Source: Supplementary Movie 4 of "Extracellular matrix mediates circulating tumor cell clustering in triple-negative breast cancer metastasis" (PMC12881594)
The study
The authors work with human triple-negative breast cancer cells, mainly the metastatic line LM2 (derived from MDA-MB-231), and ask how tumor cells without classical epithelial adhesion proteins might contact one another in suspension and in the bloodstream. They examine the matrix sugar hyaluronan and its cell-surface receptor CD44.

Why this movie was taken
It compares two kinds of LM2 cell in the same field, control cells and cells in which CD44 was knocked out by CRISPR/Cas9. Cells were freshly detached, mixed as single cells and placed in a glass-bottom chamber for live imaging. Green is CD44 and tells the two kinds apart; red is actin, used to show cell protrusions. Control cells therefore look green to yellow, and knockout cells look red only. Single panel. The methods give a 60x oil objective, 25 planes 0.4 µm apart and one time point every 5 min; the file has 9 frames. No clock or scale bar is visible in the frames seen, and whether they are single planes or projections is not stated.

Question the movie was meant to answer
How do neighboring control and CD44 knockout cells behave towards each other over time?

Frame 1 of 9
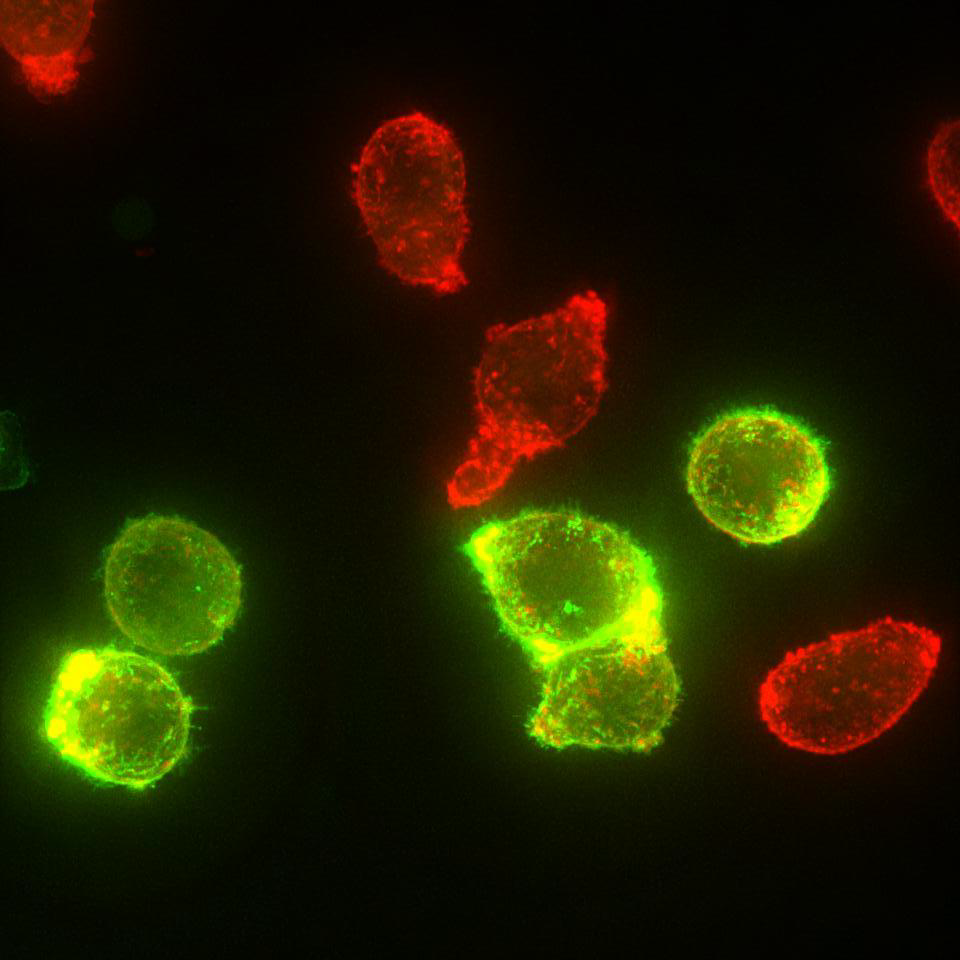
These are freshly detached LM2 breast cancer cells, which lack classical epithelial adhesion proteins, so the question is whether CD44 and hyaluronan can provide a grip instead. CD44 spans the membrane, binds hyaluronan outside and, in other cells, couples through ERM proteins to cortical actin, often on microvilli. A hyaluronan coat held by CD44 on two neighbours could therefore bridge them; other work proposes direct CD44–CD44 binding in breast cancer cell aggregation (PMC10692920). Mixing control and knockout cells tests whether contact needs the receptor, and on one side or both.

At the start, the control cells are mostly rounded and carry CD44 over a fringe of fine, hair-like protrusions. Two of them already share a broad, flattened interface, with CD44 and actin concentrated along it and especially at its edges, although overlapping membranes could add to that brightness. A second control pair has not closed: its rims lie about a tenth of a cell diameter apart, with only faint CD44-positive fringe between them. The lower cell's brightest CD44 patch sits on its flank, about a quarter turn from the neighbour, so CD44 can polarize without a contact there.

The knockout cells, marked by actin alone, are separate, several elongated with knobby, probably blebbing ends. One extends a lumpy process close to the central control pair without a clear junction. Their shape suggests an active cortex, but one frame cannot show whether CD44 loss caused it, or whether spacing reflects failed adhesion or chance seeding.

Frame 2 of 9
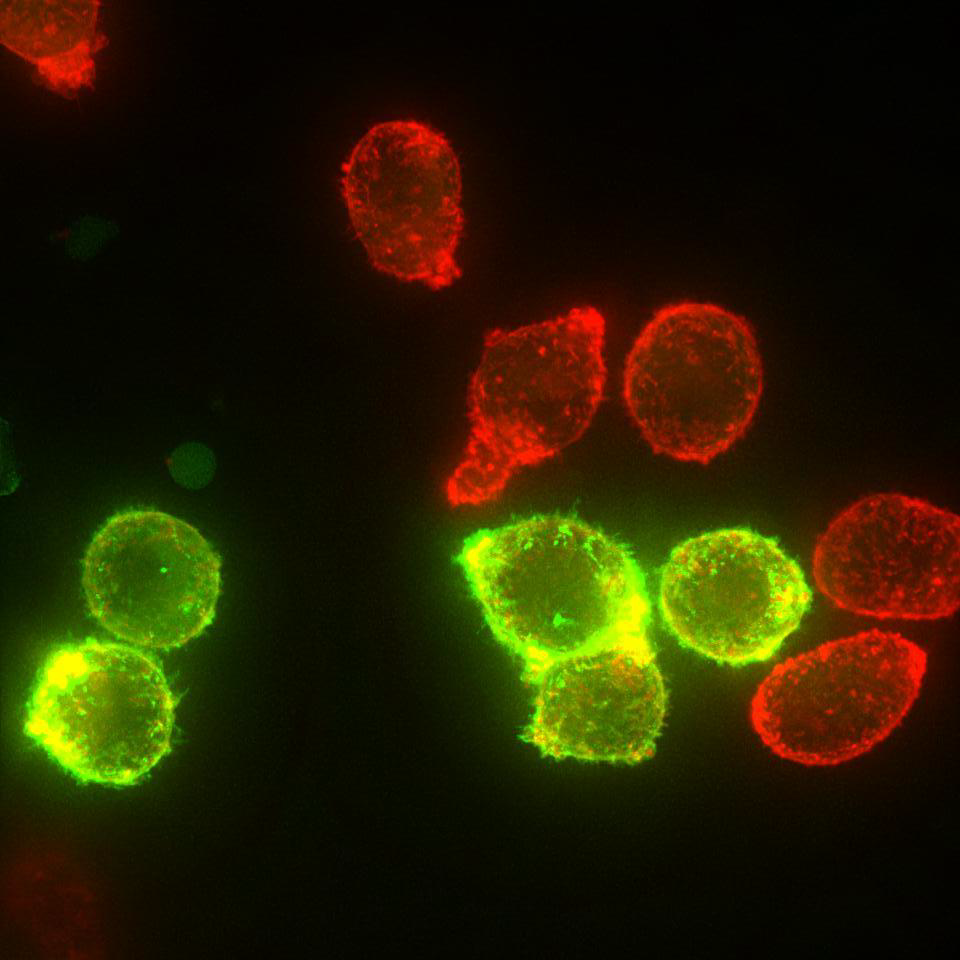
Loose cells are meeting before any new adhesion can be claimed. The lone control cell has moved about one cell diameter to lie beside the upper cell of the central control pair, leaving a narrow gap. It stays round, without an obvious leading edge, so it was probably carried by settling or fluid drift rather than crawling. Its CD44-rich side and small pointed tip face away from the control pair, toward the knockout cells, so CD44 is not yet recruited toward its new control neighbour.

The existing control pair keeps its broad interface, with CD44 and actin still enriched at the edges, which suggests a stable junction. In the other control pair, the cells shift together but their bodies stay a little apart, with CD44-bearing fringe reaching into the gap. Protrusions may already tether them, although shared drift could move them the same way.

Two more rounded knockout cells have entered this neighbourhood, close to knockout and control cells but without flattened interfaces. The elongated knockout cell retains its lumpy process, so that shape is more persistent than individual, typically short-lived blebs.

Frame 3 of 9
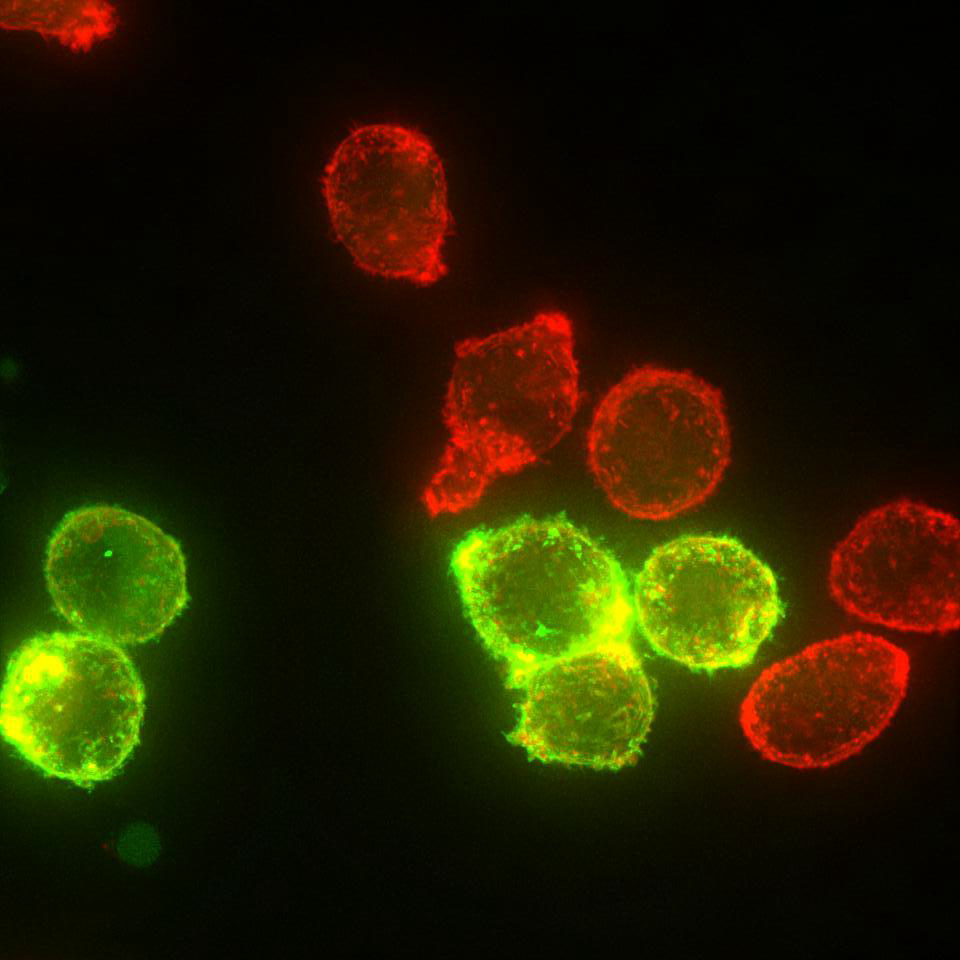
Two new contacts between control cells form in this interval. The lone control cell closes most of the gap to the central control pair, and its rim meets the upper cell beside the CD44- and actin-rich corner of the existing junction. The touch is still narrow and the arriving cell stays round. The bright corner was there before it arrived, so it is not evidence of fresh CD44 recruitment. Its pointed tip has flattened, although CD44 remains rich on the far side.

In the separate control pair, the gap between the two bodies also closes, and their rims now meet along roughly a third of a cell diameter where only fringe lay before. At this stage, CD44 on microvilli may be making the first hyaluronan-mediated links, before an interface spreads; in lymphocytes, losing microvilli also abolished CD44-mediated adhesion to hyaluronan (PMC3821644).

The arriving control cell has moved away from the knockout cell it nearly touched, so that proximity did not hold them together. Several cells shift the same way while the central pair moves less, so drift could explain both the meetings and the parting. The round knockout cell comes down by about half a diameter, near control and knockout neighbours, but keeps a smooth outline and visible gaps.

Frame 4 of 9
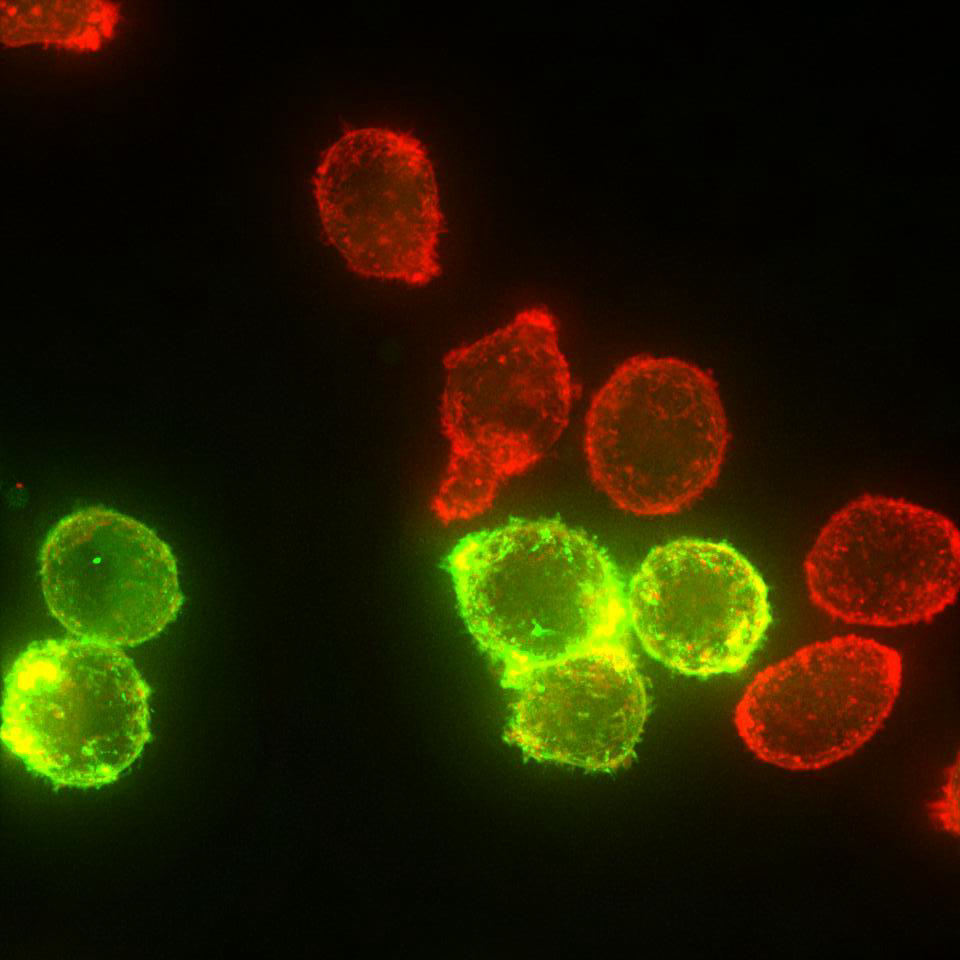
The newly met control cells hold their contact through this interval, but the junction does not yet mature. The arriving cell and the central pair shift together by a similar small amount, which fits early tethering, though common drift is not excluded. The arriver stays round, its contact stays narrow, and its strongest CD44 remains on the far side. Probably a few microvillar, hyaluronan-bridged links hold it, without enough receptor clustering or cortical remodelling to spread the interface.

The separate control pair gives firmer evidence: its two cells move slightly in opposite directions yet stay in touch, as if pivoting on a flexible link, which shared drift alone would not explain.

Knockout cells remain loose. The round one separates slightly from the arriver, while another approaches the control cluster by a fraction of a diameter, still leaving gaps. The lumpy process now lies closer to the upper control cell's CD44-rich corner, without a visible junction, so proximity between the two kinds has not become adhesion.

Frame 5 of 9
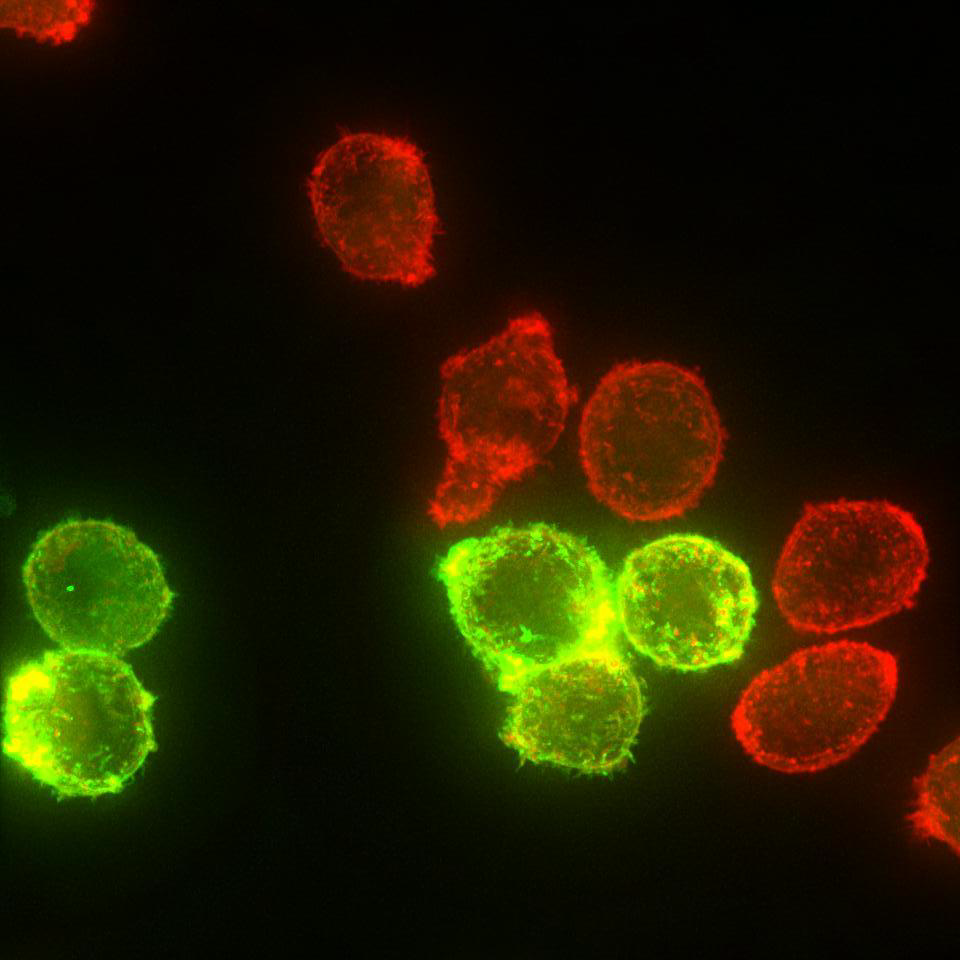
The separate control pair's new contact broadens while its upper cell turns on it, so tethering is beginning to mature into an interface. The upper cell swings sideways over the lower one and rotates by roughly 55°, carrying its internal bright spot and surface pattern round together, yet the shared stretch of rim lengthens by about a fifth. A link that can turn without parting fits many weak bonds being exchanged, as hyaluronan–CD44 bridges probably would be. A CD44-bright band runs along the interface, though two overlapping rims could account for it.

The arriving control cell moves with the upper cell of the central pair and still touches it. Its far-side CD44 patch has shifted and broken into clustered puncta, probably through rolling or receptor redistribution, though a change of focus could contribute. Its contact remains narrow.

One knockout cell travels toward the arriver, roughly halving the gap. On the way it slides along a nearly stationary knockout neighbour without dragging it or forming a flattened interface, as expected if no tether links them. The spiky knockout cell entering nearby still builds actin protrusions, so losing CD44 has not abolished them; what the knockouts probably lack is hyaluronan-binding grip. The lumpy process still forms no clear junction with its control neighbour.

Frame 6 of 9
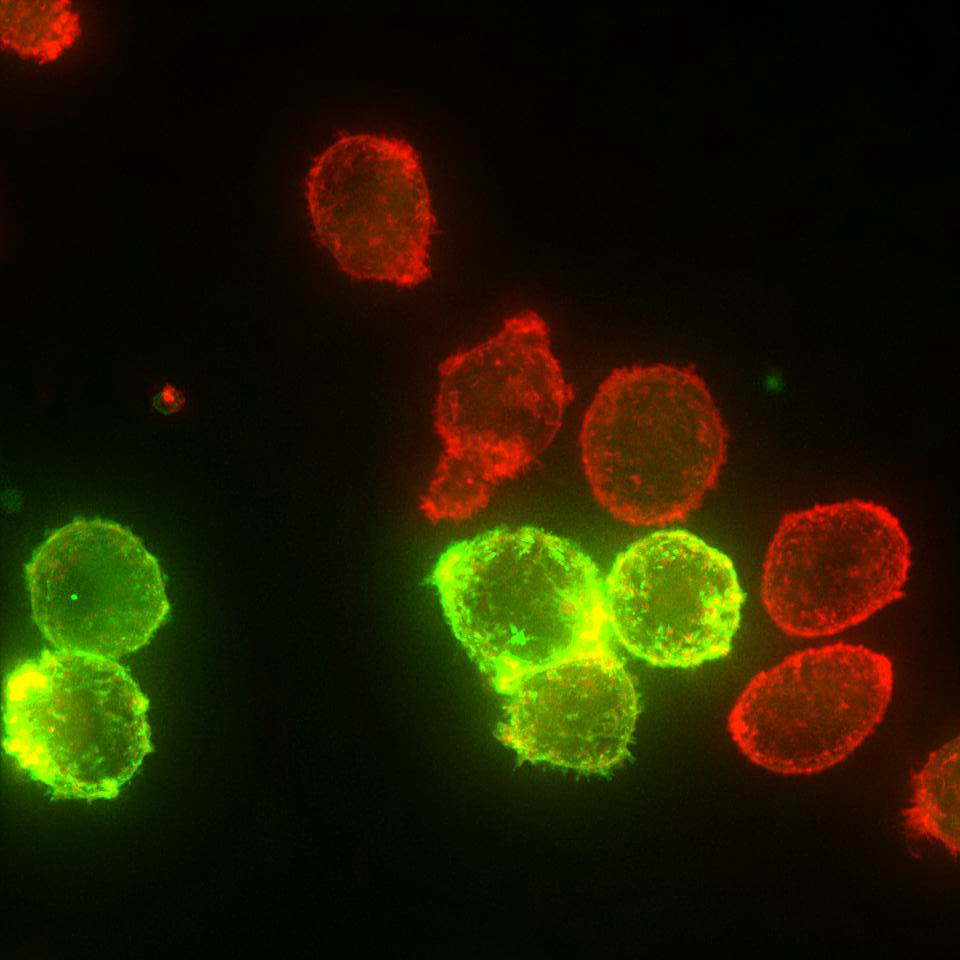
The arriving control cell seats more closely against the central pair: it moves toward the upper cell faster than that cell shifts away, the thin separation between their rims largely closes, and the stretch of rim they share lengthens by about half. The cell as a whole is still round, with clustered CD44 remaining on its far side, so this looks like tethered membranes being drawn or pushed together locally. More microvilli could now be within reach for hyaluronan-bridged CD44 links, but new receptor recruitment cannot be separated from overlap with the already bright junction. In the separate control pair, the contact keeps its new width, sideways pivoting stops and the upper cell's rotation slows to about 15°, as if added links are beginning to resist turning.

The nearest knockout cell beside the arriver moves the same way by about the same distance, so drift may still supply part of the motion; it passes its nearly stationary knockout neighbour again and keeps a gap from the arriver. The round knockout cell now lies almost against the arriver's upper rim, without flattening or CD44 gathering there. The lumpy process shifts alongside its control neighbour, still without a clear junction.

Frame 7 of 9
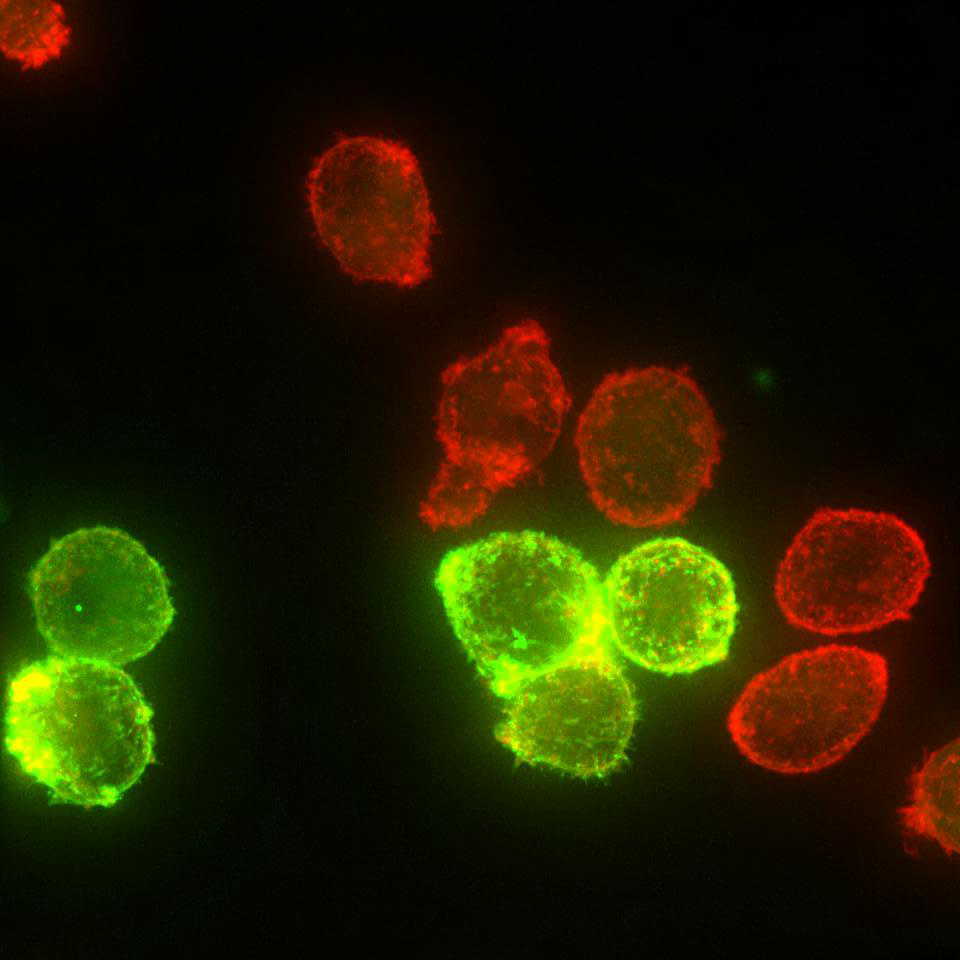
The control cells hold their contacts while a knockout cell that had come near backs away, so closeness is becoming lasting attachment only between CD44-bearing cells. The knockout cell beside the arriver reverses its recent approach and roughly doubles the gap, while the arriver moves the opposite way, slightly further against the central pair. Uniform drift cannot produce these opposite motions, although local fluid movement or rolling could.

The round knockout cell also loses its near-contact as the arriver shifts down from it, without visible membrane strands stretching between them. This suggests that CD44 on one partner was not enough to secure this encounter, though they may never have touched firmly.

The arriver remains round with CD44-rich puncta around it and its strongest rim still largely away from the junction, so its attachment probably relies on local links without whole-cell receptor polarization. The separate control pair shifts together, still joined. The lumpy knockout process stays close to its control neighbour, with no clear interface.

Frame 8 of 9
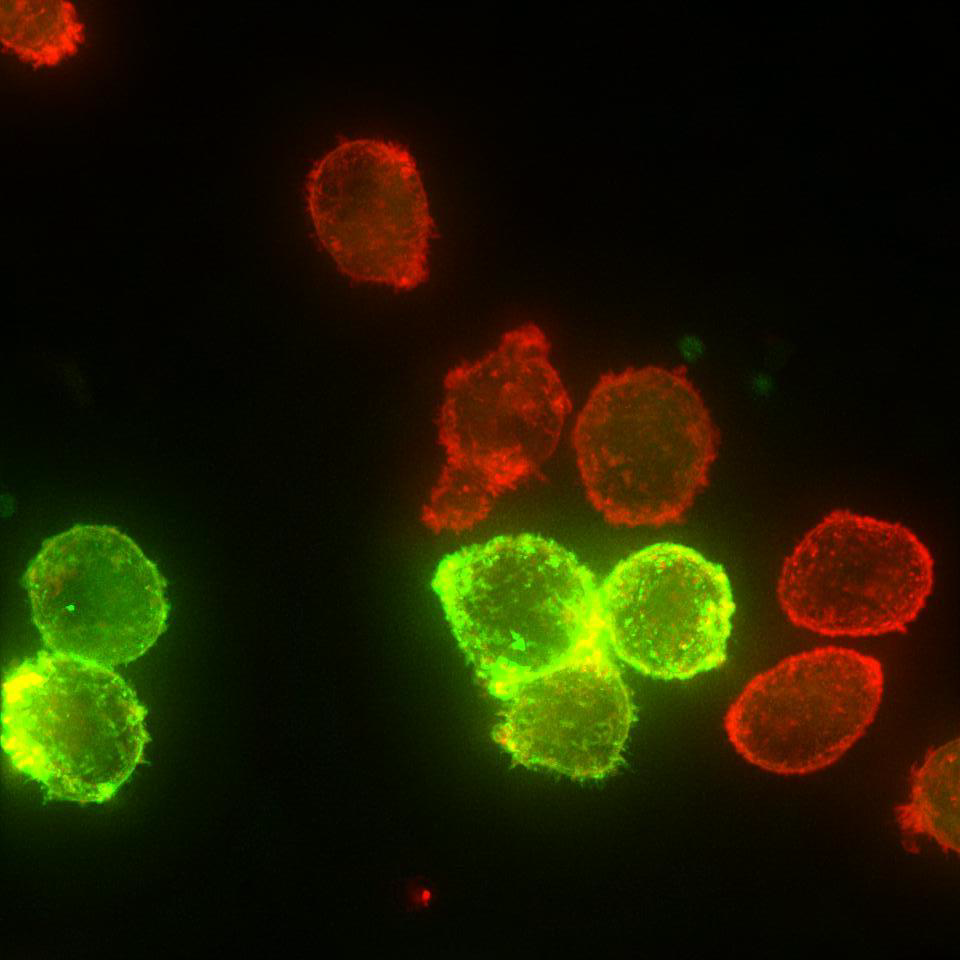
The system has settled into a holding phase: the control cells keep the partners they have, and no new contacts form. The arriver and both cells of the central pair shift the same way by a similar small amount; the arriver also edges downward relative to them by about 2% of a diameter, too little to call rolling. Its contact neither widens nor parts. The arriver is still round and its CD44 remains strong on the far rim. Puncta now cover more of its face, which rotation or a focus change could explain, so junctional recruitment is still unproven.

The separate control pair again moves as a unit, and its upper cell has now essentially stopped turning. The contact that let it spin earlier therefore behaves as a firmer hold, probably because more links share the load, although weaker fluid movement would also let it come to rest. Beside the arriver, the two neighbouring knockout cells shift slightly in opposite directions, consistent with no firm tether. The round knockout cell edges closer to the lumpy one without flattening, while its gap from the arriver widens a little.

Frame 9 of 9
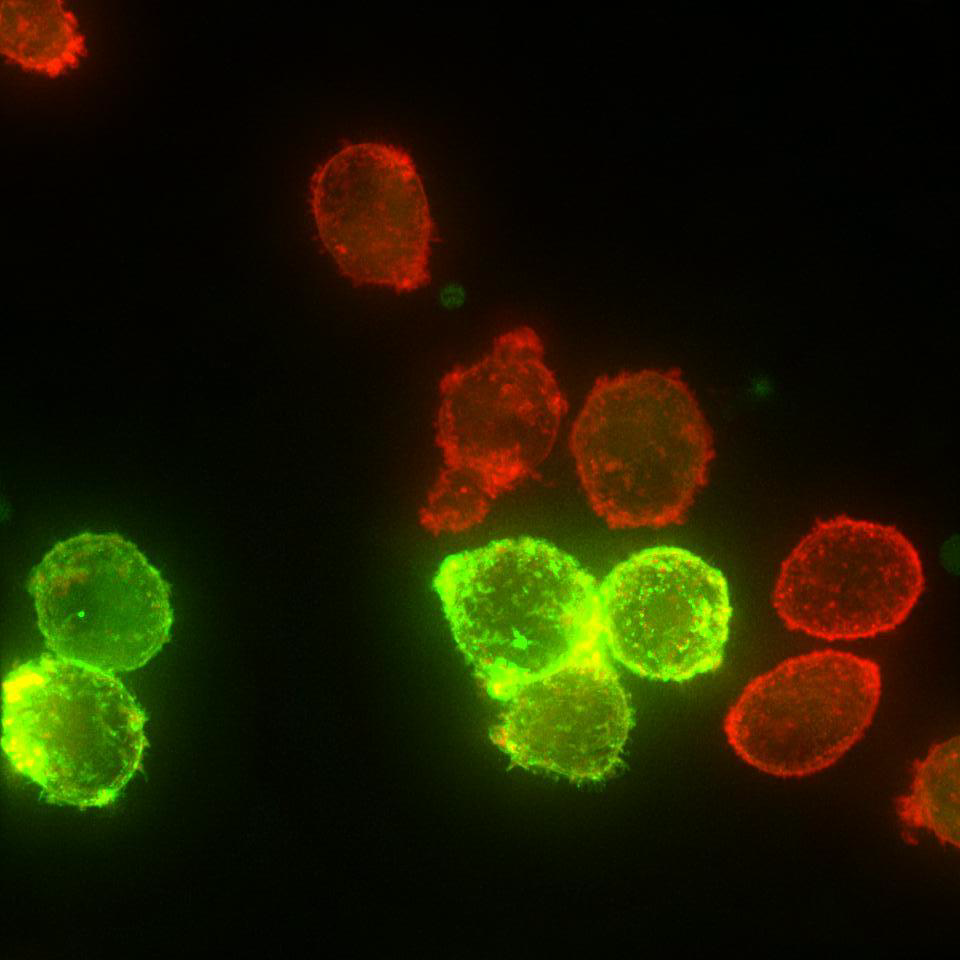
The system ends in the same holding state: control cells stay joined and knockout cells stay beside one another without visible junctions. The arriver and its upper partner draw fractionally closer, and the arriver remains round with strong CD44 on its free rim. Its contact has lasted about 30 min and is now clearly broader than the first touch, without clear receptor polarization toward it, so it is probably held and widened by local hyaluronan–CD44 links. In the separate pair, the upper cell shifts sideways more than the lower yet stays attached and hardly turns; their interface is now about as wide as that of the central pair.

Beside the arriver, one knockout cell slides past its nearly still neighbour, with the same narrow gap between them. The lumpy knockout process and its control neighbour move down together by a small amount, as shared drift would produce, and still show no junction. Both knockout types of encounter stay loose despite abundant actin protrusions, supporting a need for CD44 on both partners. With few cells and only two new control contacts, chance remains possible, and hyaluronan's role is untested here.

